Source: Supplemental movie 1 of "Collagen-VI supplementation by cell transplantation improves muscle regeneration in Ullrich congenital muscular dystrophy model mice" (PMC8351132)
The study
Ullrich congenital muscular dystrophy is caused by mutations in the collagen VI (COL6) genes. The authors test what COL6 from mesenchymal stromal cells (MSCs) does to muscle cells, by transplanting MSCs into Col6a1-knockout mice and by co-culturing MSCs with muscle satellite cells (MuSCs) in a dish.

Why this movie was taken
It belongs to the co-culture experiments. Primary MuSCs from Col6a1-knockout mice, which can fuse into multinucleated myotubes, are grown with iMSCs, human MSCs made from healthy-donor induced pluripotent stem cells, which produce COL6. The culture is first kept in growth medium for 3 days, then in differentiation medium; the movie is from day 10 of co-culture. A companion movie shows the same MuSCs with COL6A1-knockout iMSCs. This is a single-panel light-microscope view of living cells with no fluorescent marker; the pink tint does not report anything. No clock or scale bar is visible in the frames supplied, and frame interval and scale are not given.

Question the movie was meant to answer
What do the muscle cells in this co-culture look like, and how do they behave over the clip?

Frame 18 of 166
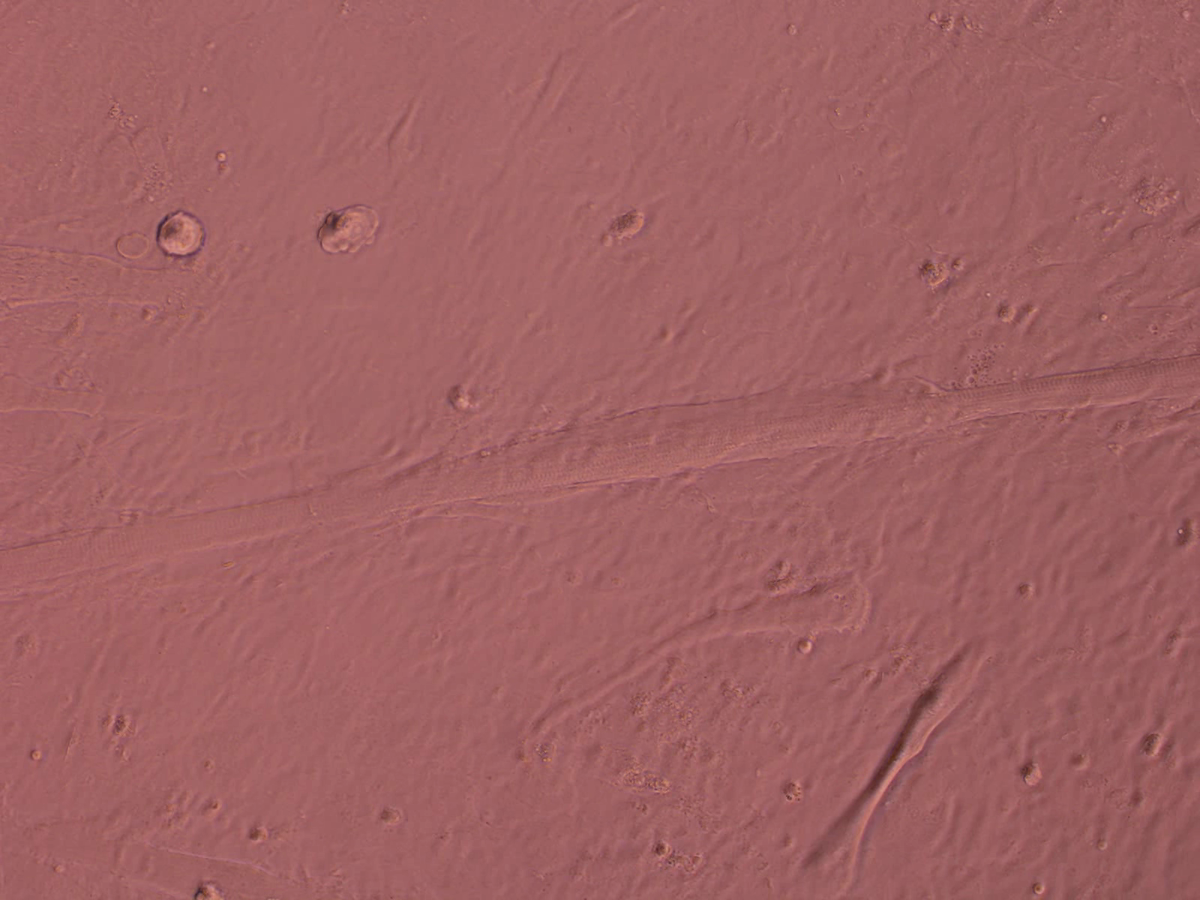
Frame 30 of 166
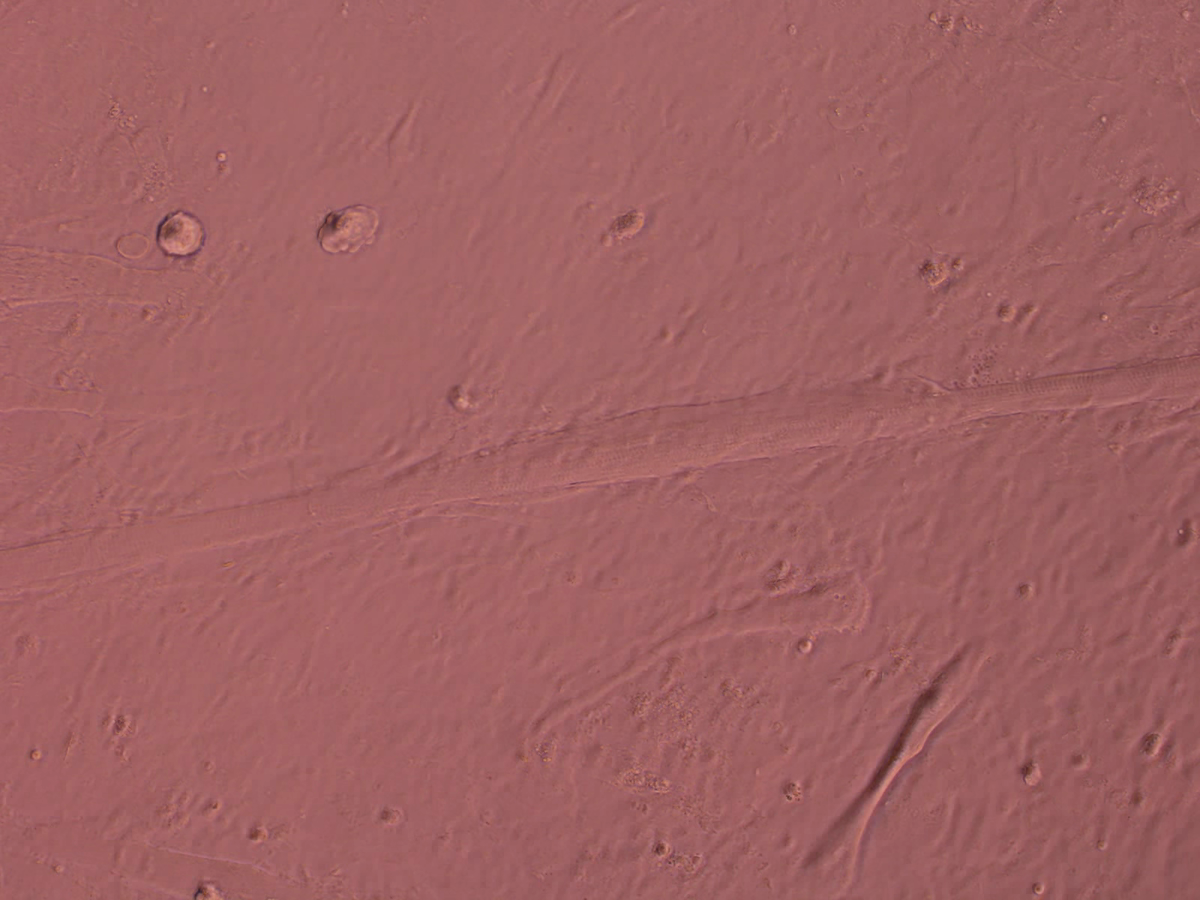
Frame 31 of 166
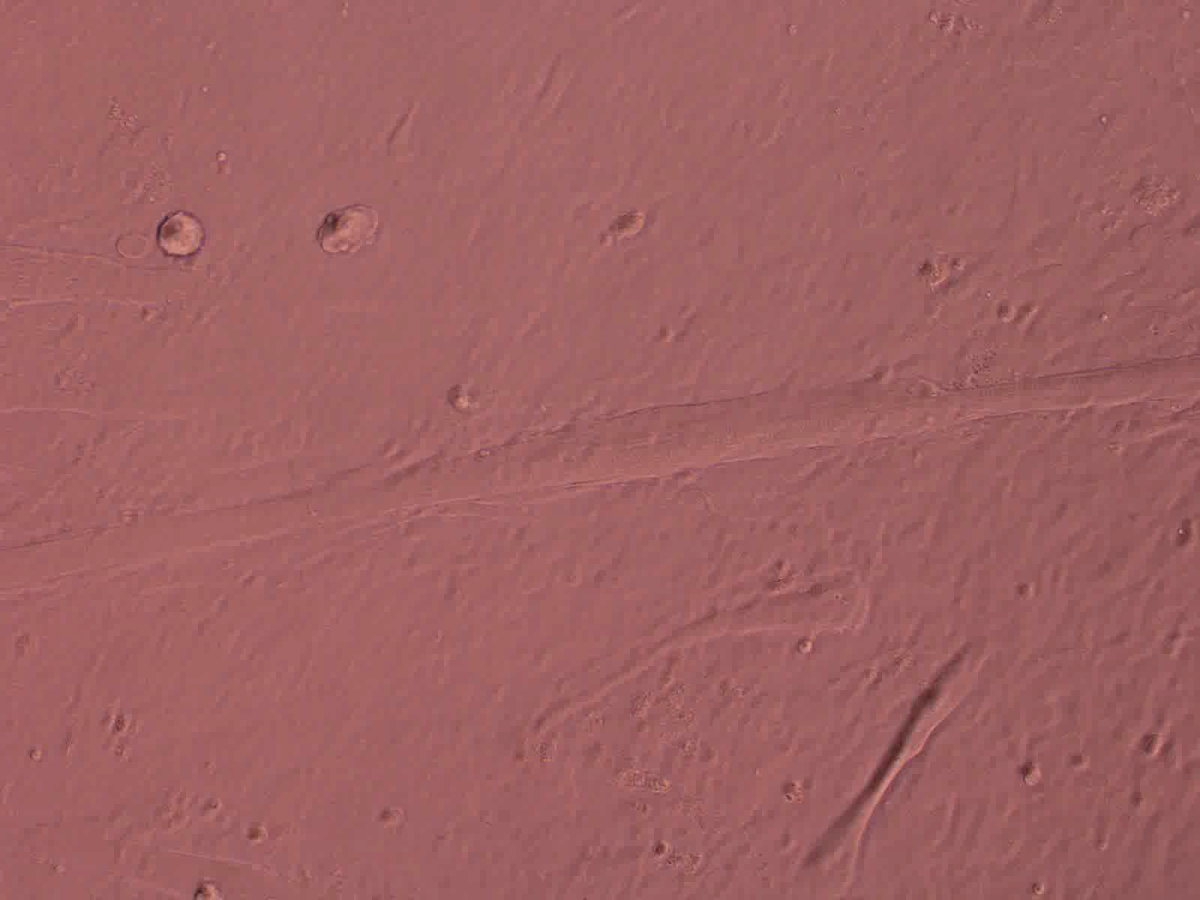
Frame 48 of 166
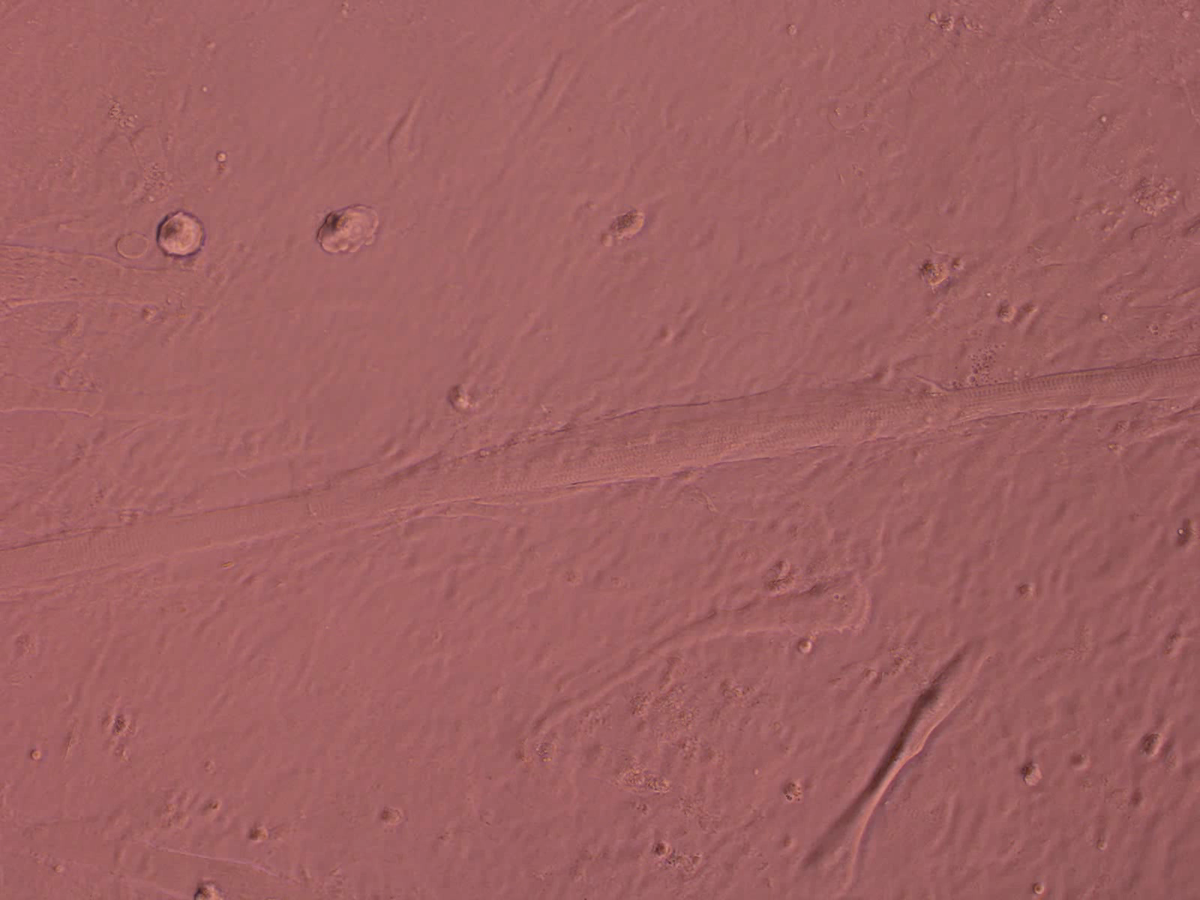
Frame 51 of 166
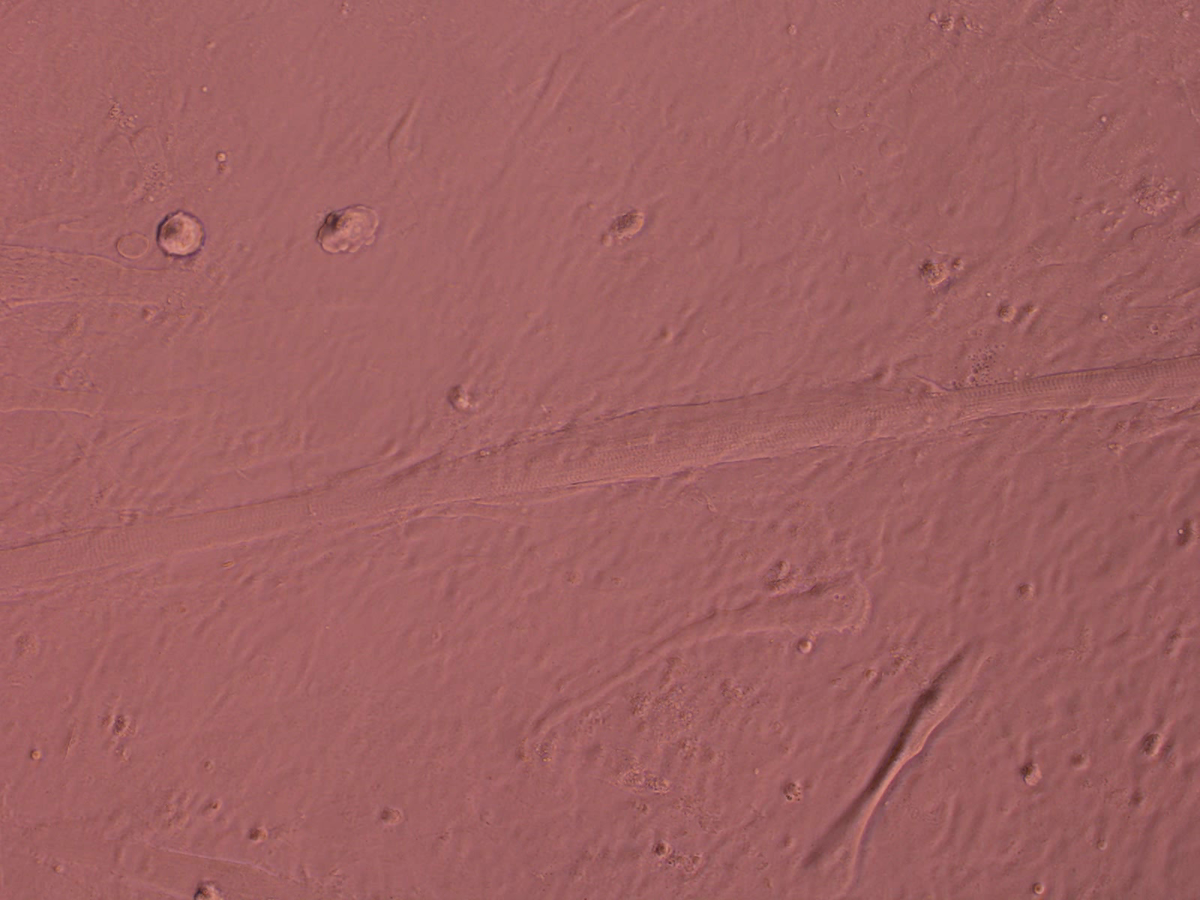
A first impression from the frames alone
Two-phase twitch: the middle shortens first, then the flanks shorten and pull it past rest. In the frames, the thick stretch shortens by about 2% while the flanks lengthen. Within a few frames it becomes up to about 1% longer than at rest while the flanks are shortened (about frames 19-22, 65-69, 131-135), and it then eases back slowly. Repetition of this order suggests a stable property of the fibre. Weak sarcomeres lengthening beside contracting ones are known in other myotubes. Here the sign reverses within each twitch, so delayed or slower activation of the flanks is a candidate, as are elastic recoil and inertia-free rebound of stretched attachments. If the flanks are really delayed, this fibre has regions with different calcium handling or myosin kinetics inside what looks like one cell.

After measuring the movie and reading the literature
Muscle fibre's middle twitches, then stretches past rest
In one twitching cultured muscle fibre, the thick middle shortens first and, after 11 of 16 twitches, is then stretched slightly past its resting length while the left side of the fibre is shorter than at rest.

What fails first. The overshoot follows 11 of 16 twitches, not all, and three of the five failures come when the next twitch arrives within 4-5 frames. Shortening of the right flank is unproven: striations suggest it, tracking does not. The decisive tests (calcium, local myosin block, cell identity) cannot be run on this movie.

What is seen. The thick middle of one striated fibre shortens by 1-2%. Within two to four frames it is usually 0.3-1.2% longer than in quiet frames, and it eases back. In 11 of 11 overshoots the left flank is shorter than at rest. Overall length from x 260 to 1160 changes by about 0.15%, so length is mostly exchanged internally. Removing the striations leaves the traces intact, and debris moves at most 0.17 px while the fibre moves 2.8 px. The first reader's sequence is therefore real for the middle and left, and only weakly shown on the right.

What may explain it. The inner left flank mirrors the middle without lag and could be passive. The stronger evidence is the far left. It is barely changed at first twitches after quiet (3 of 3) but shortened at overshoot by both tracking and striations. During later twitches it is shorter than both neighbouring control strips in 3 of 6, when a passive stretch should be longer than rest; the other three show no clear excess. Late, slow contraction beside a faster middle fits best, at about 55%. Falling resting tone in the middle (20%) and recoil (13%) stay open: among 12 well-spaced twitches overshoot tends to grow with twitch size (rho 0.45, p 0.14), as recoil would predict, though over all 16 it does not (rho -0.08). A lag by cross-correlation was not found. Calcium handling and myosin kinetics are untested. Tapering edges and sliding layers mean a flank may be a second myotube, so 'regions inside one cell' is not established.

Scope. One fibre, one movie. The companion movie does not contract, as the paper says. The paper mentions spontaneous contraction only; Fig. 6, Figs S8 and S9 and the co-culture Methods contain no motion data. Cardiomyocyte sarcomeres are known to overshoot rest late in a beat, and lesions in myotubes stretch while neighbours shorten. What remains new is a repeated regional order in a skeletal culture: a modest new case of a known kind.

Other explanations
(a) Passive recoil or inertia of stretched attachments, 13%. For: rho +0.45 with preceding twitch (n 12, not significant). Against: an overdamped spring returns to rest, not past it; the overshoot after 148 (+0.42 after -2.07) is smaller than after 64 (+1.12 after -1.43).
(b) Middle has resting tone that drops after a twitch, so flanks recoil, 20%. For: sign, slow return, mirror trace of the inner left flank, no proven right-flank shortening. Against: far left is shorter than rest during 3 of 6 later twitches.
(c) Pulling from outside the frame or by other cells, 8% as sole cause: x 1140 moves +0.65 to +1.06 px outward at overshoot, so it probably contributes on the right.
(d) Codec, focus or tracking artefact for the middle overshoot, 4%; for the far-right striation signal it is a live option.
(e) Separate overlapping myotubes with different timing: a variant of the main account, about 35-40% that at least one flank is another cell. Edges taper near x 400-450 and 930-960 and lateral strips move differently.

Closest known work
Nearest, PMC13574337 (passages opened): iPSC cardiomyocytes; single sarcomeres frequently lengthen beyond rest within a beat, and large elongations come mostly at the end of contraction. Same: series units overshoot rest while neighbours shorten. Differs: cardiac, single sarcomeres, largely stochastic. Left as new: a regional version, many sarcomeres long, in a fixed order, in one skeletal myotube culture.
PMC4726327 (passages opened): C2C12 lesions lengthen while neighbours shorten in tetanus; passive, no sign reversal.
PMC7932984 (passage opened): weak sarcomeres lengthen in myofibril relaxation; isolated cardiac myofibrils.
PMC7351515 (passages opened): static model of opposing strains along fibres.
PMC7235410 (abstract only): sarcomere non-uniformity in intact muscle.
Classical intact-fibre studies of segments in relaxation are recalled, not read.

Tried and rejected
Frame 14 as reference (within recovery, shifted strains). Narrow strips (jumps near half a striation). A clean lag from cross-correlation: not found. The claim that overshoot does not depend on twitch size: withdrawn after rho +0.45 (p 0.14) in widely spaced twitches. The claim that both far flanks compress: narrowed to the left after tracking failed to show it on the right. Middle striation strain at twitches: inflated, not used. Movie 2 by phase correlation failed on a library argument, redone. Three late literature searches found nothing closer.

